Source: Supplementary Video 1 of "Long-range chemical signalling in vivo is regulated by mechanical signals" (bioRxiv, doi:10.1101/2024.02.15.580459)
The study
The authors ask how tissue stiffness and long-range chemical guidance cues relate to each other in the embryonic frog brain. They use knockdowns, stiffness mapping by atomic force microscopy, and pieces of brain cultured in soft or stiff gels.

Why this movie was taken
It belongs to the part that looks at mechanical interactions between brain tissue and its surroundings. A piece of hypothalamus from a wild-type embryo (the text gives stage 37/38 for these explants) was cultured in a soft collagen hydrogel (about 40 Pa in the text) for 24 hours. Imaging is confocal reflection mode; the bright lines are the collagen fibre network. Each frame is a maximum intensity projection of a confocal stack, 5 min apart. The opening frame labels the explant (upper left) and the collagen hydrogel, with a dashed line at the tissue boundary; a clock is printed on a later frame and reads 55:00 min at the end. It is not stated when in the culture period this was filmed. Single panel. Scale bar 40 µm.

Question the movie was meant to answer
Does the explant interact physically with the surrounding fibre network over time, and if so, where and how?

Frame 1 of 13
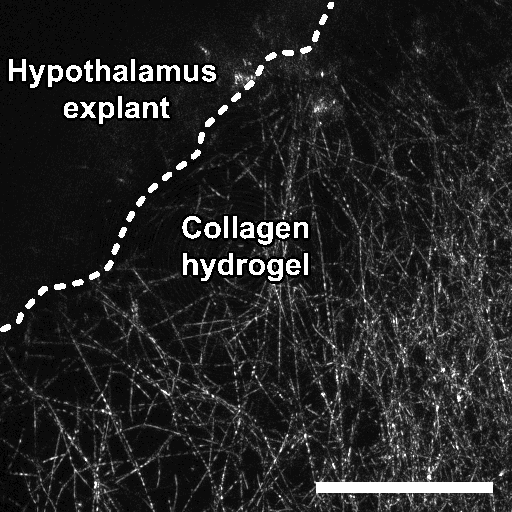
A piece of *Xenopus* hypothalamus is sitting against a soft network of collagen fibrils, and the experiment asks whether its cells mechanically engage that network. The explant is mostly neuroepithelial cells and young neurons, held together by cadherin junctions and able to generate tension with actomyosin. In other systems, cells grip collagen through integrins and pull on it by contracting or by retracting protrusions. At about 40 Pa the gel should yield to small forces, and because the fibrils are long and entangled, a local pull can be carried many micrometres. The fibrils therefore act as an unlabelled force reporter: they scatter light strongly, while the cells remain almost dark.

At this point the network is intact and already uneven. Fibrils are sparse beside the explant's middle edge and dense farther out. Several long, fairly straight strands, some gathered into a loose bundle, run from the deeper gel toward the upper margin, where reflective patches lie on and just beyond the tissue border. Earlier pulling could have aligned them, but so could gel casting; the sparse zone could reflect fibre clearance or simply weaker signal beside thick tissue. One frame cannot show force. Active traction should displace fibrils directionally, most strongly near the explant, whereas drift would shift the whole network together.

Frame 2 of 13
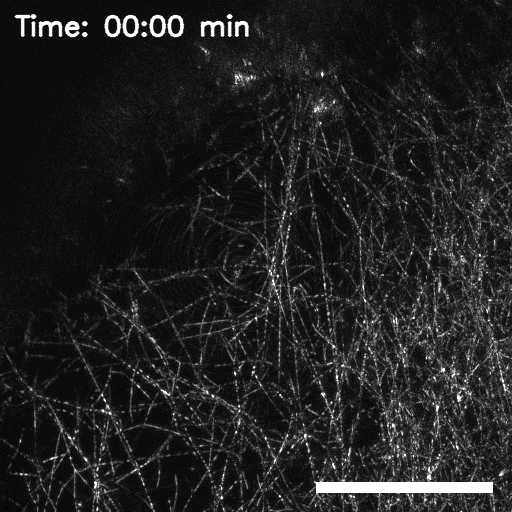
The explant has not yet done anything measurable to the gel. Every fibril and reflective patch matches the opening view, and the clock reads 00:00, so this is the same moment without the labels and serves as the zero-time reference.

With the lettering gone, the collagen is seen to be continuous between tissue and deeper gel. The long strands gather into a bundle that runs unbroken toward the reflective patches at the upper margin, with finer fibrils joining it from the side. My earlier note overstated the sparse zone: thin, dim fibrils cross it and reach the explant's edge (the faint concentric rings there are optical interference, not collagen). The explant therefore probably has a physical route for transmitting force outward. If cells at that margin are gripping the bundle, it should move along its length toward them, drawing its side fibrils with it; contact alone does not show pulling.

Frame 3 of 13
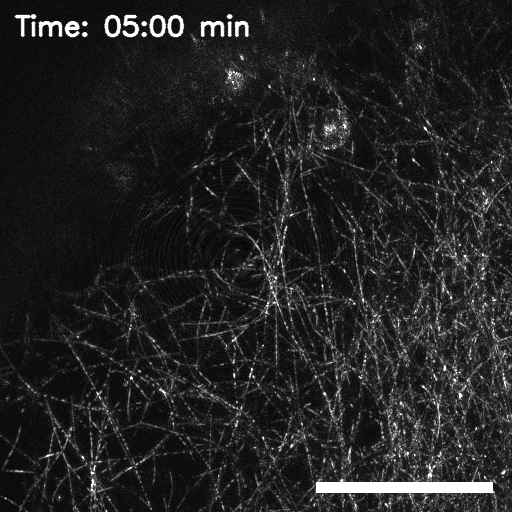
The explant margin is now active, and the collagen beside it spreads apart, as expected if cells at the upper margin pushed outward or let go of an existing pull. One reflective patch has become a rounded body with a speckled rim, 8-9 µm across and about 5 µm farther toward the gel. It is probably a single cell rounding up or protruding, although a move through depth could also reveal its outline in a projection. The neighbouring patch has compacted and shifted almost 2 µm into the tissue, away from the body.

Strands beside the middle of the explant have moved about 1 µm toward it, carrying the bundle with them, and a fibril at its edge now curves, while the gel on the other side of the body and bundle has moved about 0.5 µm the opposite way. Opposite motions on the two sides, smaller farther from the margin, cannot come from drift of the whole gel. The bundle I expected to slide lengthwise has not clearly done so: it shifted mainly sideways. One interval cannot separate pushing from relaxation of earlier traction, or from fluctuation in a very soft gel.

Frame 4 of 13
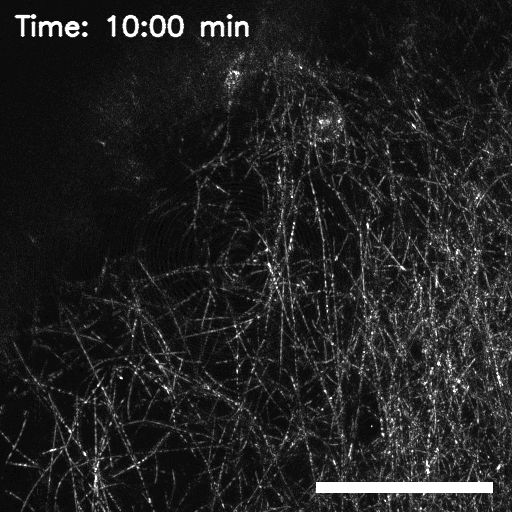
The explant now appears to be pulling on the gel, and the collagen closes in on its upper margin from both sides. Fibrils along the middle and lower border have moved 1-1.5 µm along the border toward that margin, and the gel beyond the rounded body has moved 1-2.5 µm back toward it, so the spreading of the previous interval is reversed and overshot. All regions also share a shift of about 1 µm in one direction, which could be drift. The convergence cannot be drift, because the two sides move toward each other. It is largest beside the upper margin but still measurable 50 µm and more away, as expected for long entangled fibrils that carry a pull far. Strands below the margin now run more nearly parallel toward it, consistent with slack being drawn up.

The rounded body has shifted about 2 µm back toward the tissue and its rim has blurred. It may be retracting while gripping collagen, or partly leaving the imaged depth. A thin strand now links the neighbouring patch to fibrils below, perhaps a second attachment. Actomyosin pulling through integrin adhesions is the likely cause, though neither is labelled. Traction now explains the motion better than random fluctuation; whether it is sustained remains open.

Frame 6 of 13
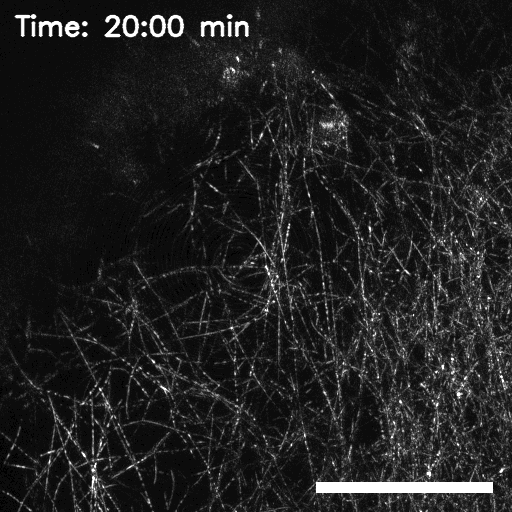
The explant is letting go of much of the gel it drew in, so its pull at the upper margin looks like an unsteady tug rather than a steady haul. Relaxation comes in two steps. Fibrils on the tissue side, with the upper bundle, slip back 0.4-0.8 µm in the first five minutes. The gel beyond the rounded body then moves about 1 µm away from the margin in the next five, and the body moves about 1.5 µm outward with it. The collagen on the two sides has thus separated again, to about the spacing it had at the start, so the displacement was mostly elastic and reversible. The cells may have relaxed actomyosin tension or lost some grip.

Some contact probably remains. Several strands still converge just beneath the body, and a fibril along its gel-facing side has straightened and brightened, though rotation into a more reflective orientation can also brighten collagen.

The strand linking the neighbouring patch to the gel now fades before it reaches the patch, although its curved lower part persists. That weakens my suggestion of a second attachment: its upper end detached, or left the imaged depth.

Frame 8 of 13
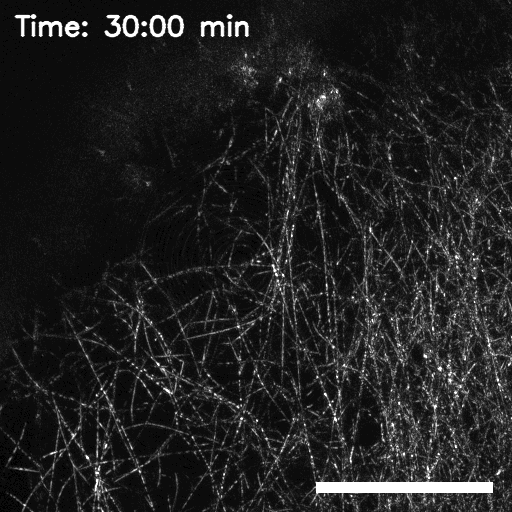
The cell-like body at the upper margin retracts fast, and the collagen does not go with it; the gel moves only afterwards. In the first five minutes the body moved 6-7 µm back toward the explant, while most fibrils shifted by no more than about 0.3 µm and those nearest it by about half a micrometre. The fibril along its gel-facing side stayed where it was, left behind as the body withdrew. The body therefore probably had little firm hold on this collagen, or its adhesions slipped; part of its move may also be through depth.

In the next five minutes the tissue surface and the gel move together. The body, the neighbouring patch and the fibrils at the explant's edge shift 1-2 µm in the same direction, toward the upper margin and along the border, and the bundle follows, most at its top. The gel beyond the body moves about 0.4 µm the other way, so the network is again closing in on this site rather than drifting. Because tissue landmarks and collagen travel as a unit, a contracting or sliding stretch of the explant surface is a better explanation than one cell reeling in fibrils; actomyosin is the likely motor. Several fibrils now fan into the space beneath the body, and the bundle still shows no clear lengthwise sliding.

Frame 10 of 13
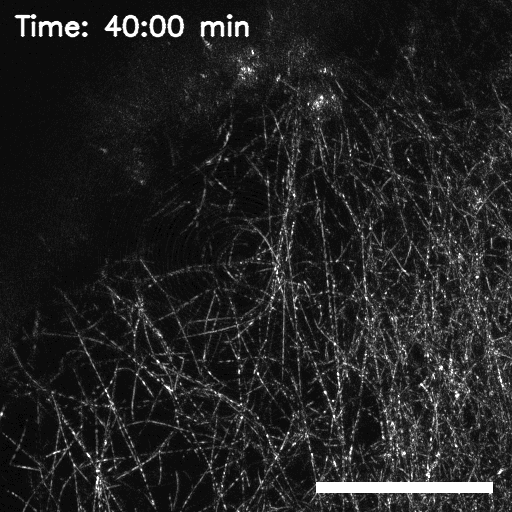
The explant completes a second pull and then begins to release it. By 35 min the fibrils along its border and the bundle had moved another 0.7-1 µm along the border toward the upper margin, with the cell-like body, while the dense gel farther out hardly moved. By 40 min they had slipped back by about the same amount, up to 1.7 µm nearest the upper margin, and the deep gel moved slightly the other way. This gradient, from about 1 µm at the tissue to almost nothing in the deep gel, marks it as local deformation rather than drift.

The collagen beside the tissue has therefore partly sprung back, which points to elastic loading and a fall in tension, although at 40 min some of the displacement gained since the body's retraction remains. That remainder could be held by actomyosin tension or reflect fibrils that have slid plastically; only releasing the tension would distinguish these. In other systems, whole cell clusters can do something similar: some breast tumour spheroids in collagen relax and contract again in twitches lasting about 20 min (PMC7192581).

The body stays compact, and fibrils still fan beneath it. The long bent strand below it can be followed more continuously past its bend, suggesting that it carries load, though rotation could also make it more visible.

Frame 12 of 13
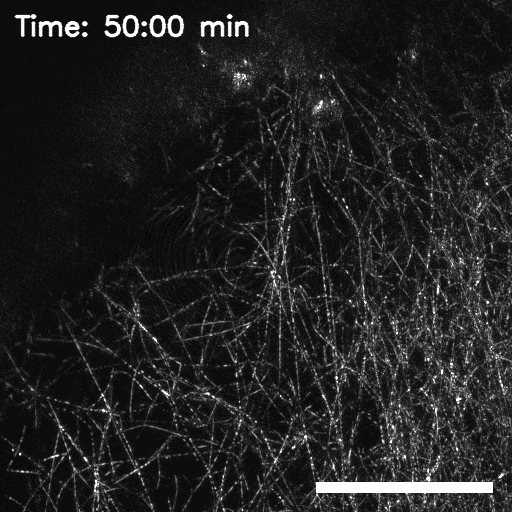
The explant continues to let the gel go rather than hauling on it again. In the first five minutes fibrils along its middle and lower margin, and the upper bundle, slide another 0.5-1 µm back along the border, away from the upper margin. In the next five the whole field moves about 0.7 µm in one direction, dense deep gel and cell-like body included, so that step is mainly drift; only a few tenths of a micrometre of further spreading remain once it is discounted. Over the ten minutes the tissue-side collagen has moved about 1 µm relative to the deep gel, continuing the release that began between 35 and 40 min.

One strand running from the lower edge into the gel has straightened and brightened, as it was in the opening view. It had become slack or bent while the network was drawn toward the upper margin, so its straightening probably marks return to the resting layout, not a fresh pull at this edge. The neighbouring patch has likewise shifted back about 1 µm with the fibrils, which again suggests that the tissue surface and attached collagen move as a unit. Mechanical coupling thus extends along much of the border, not only at the upper site. The cause of the release is not visible: falling actomyosin tension is likely, with elastic fibrils carrying the tissue edge back.

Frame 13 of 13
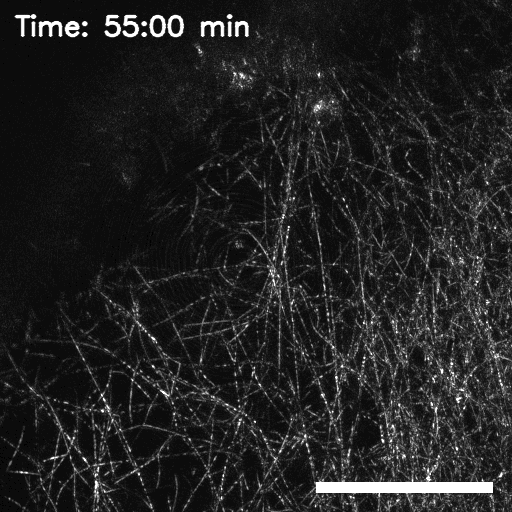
The explant and its collagen have come to rest. Over the last five minutes fibrils, bundle, cell-like body and neighbouring patch all move by only about 0.2 µm, the smallest change of any interval, so the release has run its course and no new pull has begun.

The network now almost superimposes on its opening layout: collagen beside the tissue lies within about 0.2 µm of where it began, deeper gel within about 0.5 µm, and the body and patch are back in place. The excursions of the past hour were therefore almost entirely elastic, leaving little sign of permanent rearrangement. Return to the starting position does not mean zero force: the explant may keep a steady baseline tension on the gel, around which it fluctuates, and a movie that begins after attachment cannot show that baseline.

Over 55 minutes, the explant's surface deforms the collagen in local, intermittent pulls that are strongest near the upper margin. The movie supports physical coupling, but does not identify the adhesions or motor, or measure force.

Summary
The explant sits in a soft, continuous collagen network that closes in on its upper margin and relaxes again, about twice in 55 minutes. Between 0 and 5 min, a cell-like body at that margin moved about 5 µm toward the gel, and collagen on its two sides spread apart by about 1 µm. Between 5 and 10 min, collagen converged on the margin from both sides by 1-2.5 µm; by 20 min it had relaxed. The body retracted 6-7 µm between 20 and 25 min with almost no collagen following. From 25 to 35 min the tissue edge and adjoining fibrils moved together about 2 µm along the border toward the upper margin, while the deep gel hardly moved. From 35 to 50 min this was released, with a drift of about 0.7 µm shared by the whole field at 45-50 min.

At the end, fibrils, body and neighbouring patch lie within about 0.5 µm of where they began. The system made reversible, mostly elastic excursions with almost no net hauling. Actomyosin and integrins are likely but unlabelled.

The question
Yes for interaction, with limits on mechanism. Border fibrils move with tissue landmarks, while collagen deeper in the gel moves less or the opposite way, which whole-field drift cannot explain. Displacement is largest beside the upper margin and extends along the middle and lower border, where fibrils move mainly along the border rather than straight into the tissue. It is intermittent and reversible; frame 13 almost superimposes on frames 1 and 2. The movie does not cleanly separate pulling from pushing or from the tissue shifting as a whole, because projections hide depth. It has no cell-free or contractility-blocked control itself. In the paper's second movie, however, the gel around another hypothalamic explant relaxes outward after Cytochalasin D, so a steady actin-dependent pull is likely here too.

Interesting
1. The network returns to its starting layout after two pulls of roughly 15-25 min each. This suggests elastic deformation, with tension fluctuating around a steady level. Some breast tumour spheroids in collagen show synchronized twitches of about 20 min (PMC7192581); whether brain tissue does the same is a guess from two cycles. I am confident of the return, less so of the cause. Fibre tracking in 3D over several hours, before and after myosin inhibition, would test it.

2. The cell-like body retracts without the gel, and the larger collagen movement comes five minutes later, with the tissue edge. The pull may therefore come from the tissue surface collectively rather than from this body. It could be a protruding surface cell, a bleb or a migratory cell such as a macrophage; I am unsure even that it is one cell. Membrane, actin and cell-type markers, imaged every few seconds, could identify it and show whether it holds collagen at all.

3. A fibre bundle already leads to the upper margin at time zero, and never clearly slides lengthwise. It may record earlier pulling or simply casting, or include neurites, which are visible in the same imaging mode in the paper's second movie; confidence is low. A neurite marker, and filming from gelation with and without tissue, would tell. Laser-cutting the bundle and watching for recoil would test whether it carries tension.

